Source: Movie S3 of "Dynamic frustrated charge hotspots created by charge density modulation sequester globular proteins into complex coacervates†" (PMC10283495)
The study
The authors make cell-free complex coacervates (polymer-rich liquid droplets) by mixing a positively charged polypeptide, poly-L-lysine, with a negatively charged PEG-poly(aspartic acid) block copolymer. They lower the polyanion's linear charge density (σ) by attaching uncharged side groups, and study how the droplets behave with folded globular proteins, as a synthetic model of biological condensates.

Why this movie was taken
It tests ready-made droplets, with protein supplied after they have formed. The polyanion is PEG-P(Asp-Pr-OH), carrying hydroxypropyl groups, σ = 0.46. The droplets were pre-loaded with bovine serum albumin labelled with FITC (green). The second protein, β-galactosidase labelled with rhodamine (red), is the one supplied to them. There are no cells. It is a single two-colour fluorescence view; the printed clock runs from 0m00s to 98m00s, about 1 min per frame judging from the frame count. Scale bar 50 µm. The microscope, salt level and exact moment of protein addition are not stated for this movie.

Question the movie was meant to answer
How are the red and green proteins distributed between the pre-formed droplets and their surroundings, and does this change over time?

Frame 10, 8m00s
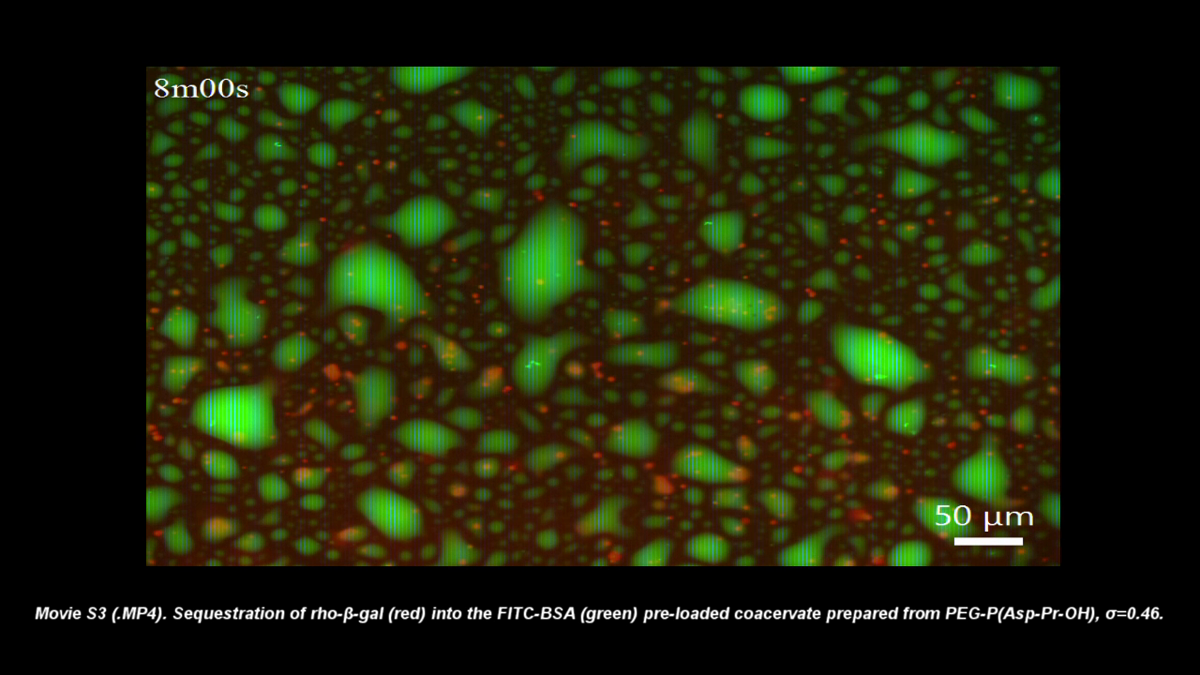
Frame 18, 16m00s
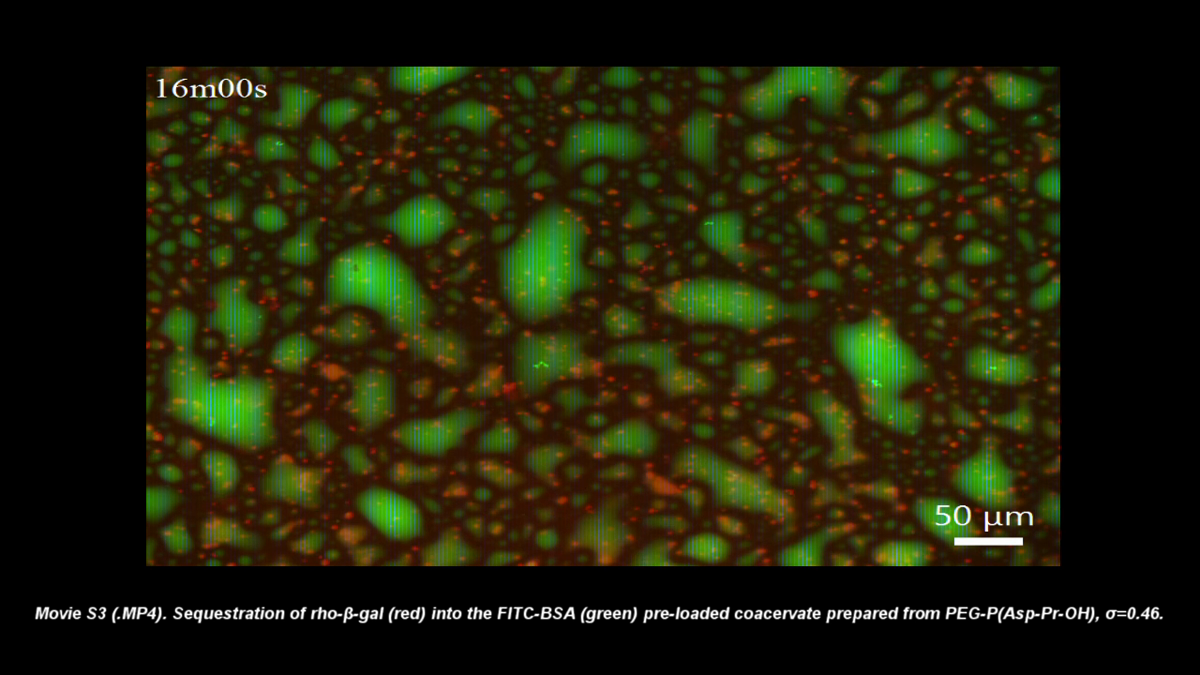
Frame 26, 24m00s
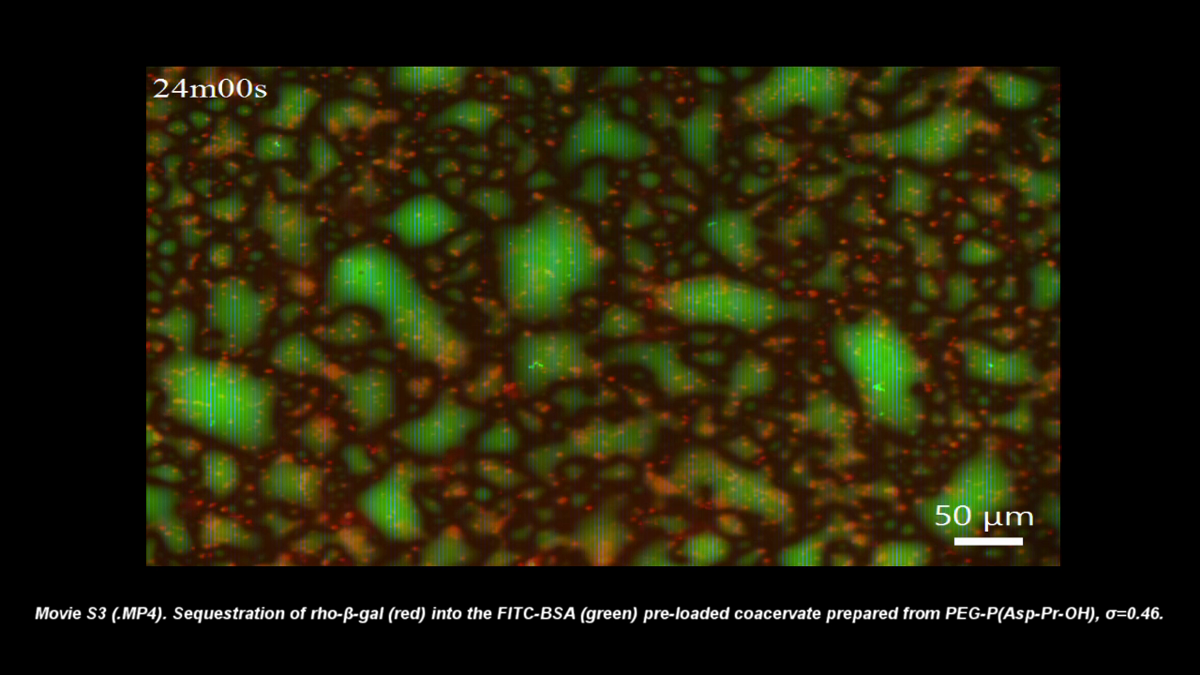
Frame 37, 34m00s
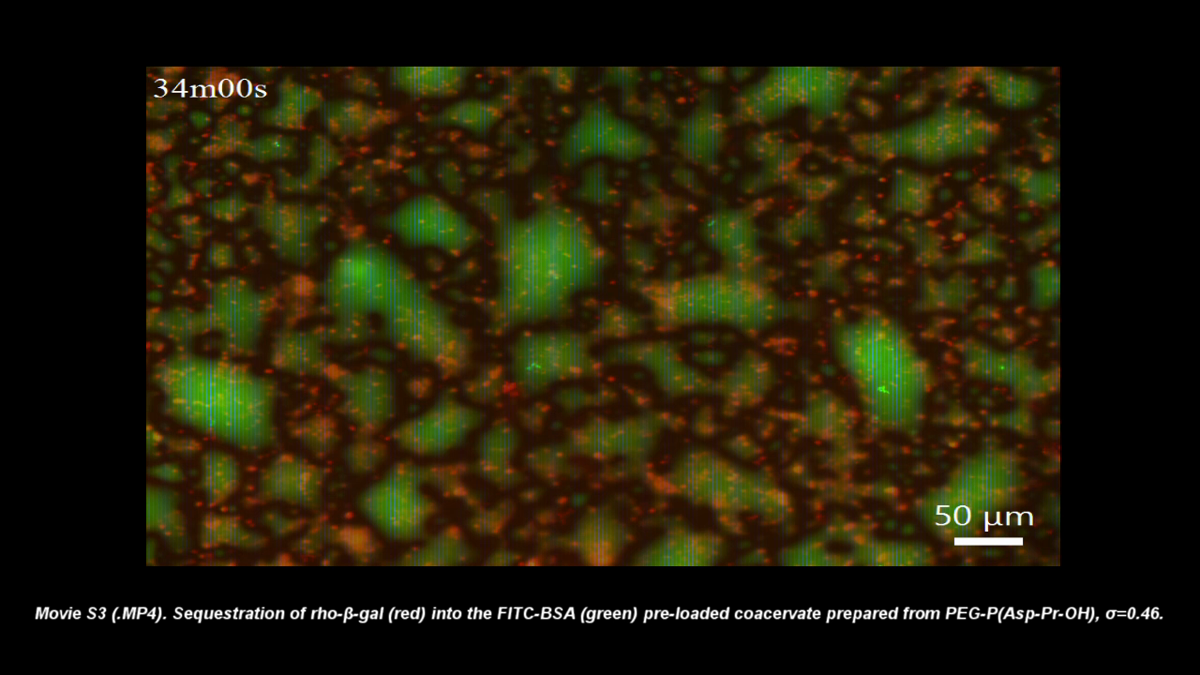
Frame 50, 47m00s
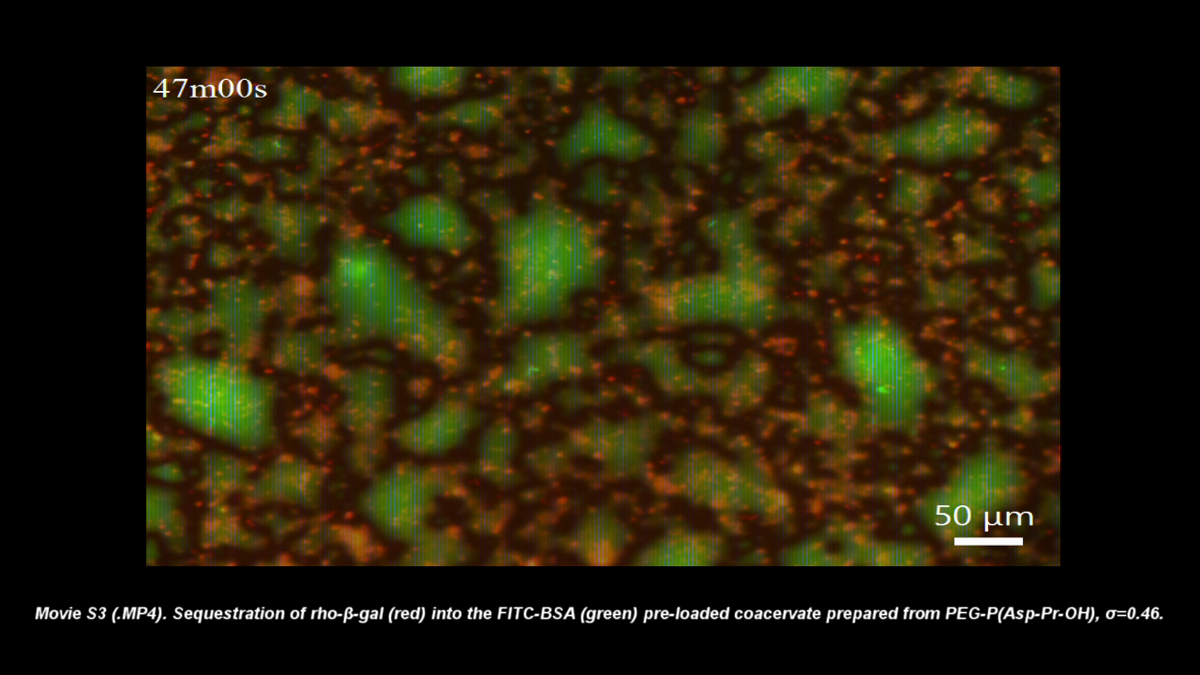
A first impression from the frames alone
The enzyme stays in discrete bodies over liquid coacervate for more than an hour instead of dissolving into it. Seen: enzyme spots appear from the first minutes, stud the large droplets by 16-24 min and are still separate, in nearly the same arrangement, at 98 min. The same droplets fuse and fill notches within minutes during the first half, so the host flowed while the guest did not blend. Knowledge: an acidic tetramer and excess polylysine can form their own dense complex. Inference: the enzyme may be a kinetically trapped complex or a second immiscible phase, so 'sequestration' here may be capture of particles rather than partitioning of dissolved molecules.

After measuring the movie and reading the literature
Enzyme clumps sit in droplets without blending
In this one movie a large enzyme appears within minutes as bright clumps on and around polymer droplets and most clumps stay put to 98 minutes; the paper already reports such immobile enzyme granules, and where the clumps form was not tested.

The decisive test of origin, enzyme without droplets, is absent from the movies and figures examined and cannot be run here. The reader saw discrete enzyme bodies over BSA-loaded droplets and proposed capture of particles rather than dissolved molecules.

The bodies are real in this one field. Red is nearly featureless at the start and crowded by 16-24 min; counts rise from a noise level of 73 to 1,338 at frame 37. Of 827 spots at frame 26, 71% still have a partner within 4 pixels at frame 104, against 13% by chance; in big droplets it is 58% of 178, so 'nearly the same arrangement' is too strong there.

Droplets fuse between frames 14 and 18, but after frame 49 green is almost frozen (8-frame correlation 0.99), so the last hour does not show a mobile host holding a separate guest. Focus slips in both colours, and red haze in large droplets rises, so partial blending is possible.

How do the bodies arise? The usual rise takes one frame (661 spots). Of 787 early onsets, 59% lie off local green, with only a slight preference for green (41% against 34% at random); later 86% lie on it. In Movie S1, the same enzyme without BSA, I followed one red-bearing clump that protruded from a droplet and was drawn in. Seven S1 droplets are patchy (CV 0.92-2.15); BSA fills 108 S2 droplets smoothly (0.14). These favour clumps formed before or at contact (about 50%). Against this, the blurred-precursor test was negative for 2-6 frames before onset, and one-minute sampling would miss fast nucleation in place. Whether the clumps contain polylysine, and whether they are solid or trapped, is untested in these movies.

The source paper already reports the core result: β-gal granules more prominent than for BSA and no FRAP recovery, with S27 at the same σ, S28 and S36. S36 is close to the bleaching test the reader asked for, though in separately prepared droplets. S24 shows loss with salt. What it does not say, in the passages I read, is that granules are present within minutes when enzyme meets ready-made droplets, or that clumps appear off the droplets; it cites these movies as sponge-like absorption. Uniform co-mixed enzyme in Figs 2a and 4b might suggest that order of addition matters, but co-mixed enzyme is granular in S24a and S26, so I make no such claim.

Solid protein inside charged droplets is known elsewhere (PMC9357037). What remains is a caution about two supplementary movies. Filtering the stock, and imaging enzyme with droplet-free supernatant and with polylysine alone, would settle the origin.

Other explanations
(a) Authors' view: protein partitions, then agglomerates inside droplets as a favoured state (about 30% as the main route here). For: granules increase with time and temperature (S28), are more prominent for β-gal than BSA (S27) and disappear with salt (S24b); rising haze in large droplets; slight onset preference for green. Against: 59% of 787 early onsets are off local green, at full brightness in about one frame, within minutes.
(b) A second immiscible liquid of enzyme plus polylysine (about 10%). For: charge (-40 per β-gal subunit, Table S3). Against: irregular, non-rounding clumps in S1 and S27 and near-zero FRAP recovery in S36. Polylysine-only mix not tested.
(c) Spots above or below droplets in projection (about 10% as the whole story). Against: S27 and S36 show granules within droplets in other samples. It probably inflates counts here; no z-stack of this movie.
(d) Display or codec artefact: rejected; spots persist far above shift nulls and are absent at frame 1.
'Kinetically trapped' is not separable from a stable solid: the paper argues against a transient state because time and heat promote granules; salt reversal fits either.

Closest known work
Nearest: PMC10283495 (source, opened): same polymer, enzyme, granules and immobility. Left as new: only timing in ready-made droplets (minutes, not 6 h or overnight), onsets mostly off bright green, and one engulfment.
PMC9357037 (opened, passages): α-synuclein coacervates with polylysine or tau; gelation or aggregate puncta inside condensates. Same kind; differs because the aggregating protein is the scaffold and puncta form within.
PMC8179374 (opened, passages): glucose oxidase with a cationic polysaccharide forms liquid coacervate and multiphase droplets; supports rival (b) in principle; differs in being liquid and pH-driven.
PMC5059748 (abstract opening only): coacervate arrays spontaneously take up dyes, enzymes and particles. PMC11063173 (abstract opening only): engulfment in DNA coacervates. Seven searches of titles and abstracts found no study of pre-clumped β-gal captured by coacervates; that is weak evidence of absence.

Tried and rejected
A first spot count used a wrongly sliced array (labels off by 15); redone in a check. Precursor test: no difference 2-6 frames before onset; blurred blobs are seen by eye only. Late fall in spot number as dissolution: not accepted, since green loses contrast too. S1 one-step fraction (0.83-0.98 for 60 patches) not leaned on, because S1 holds each image for many frames and its red is coarse. An order-of-addition claim from my earlier draft is dropped: co-mixed β-gal is uniform in Figs 2a and 4b but granular in S24a, S26 and S27, with σ, temperature and time differing.

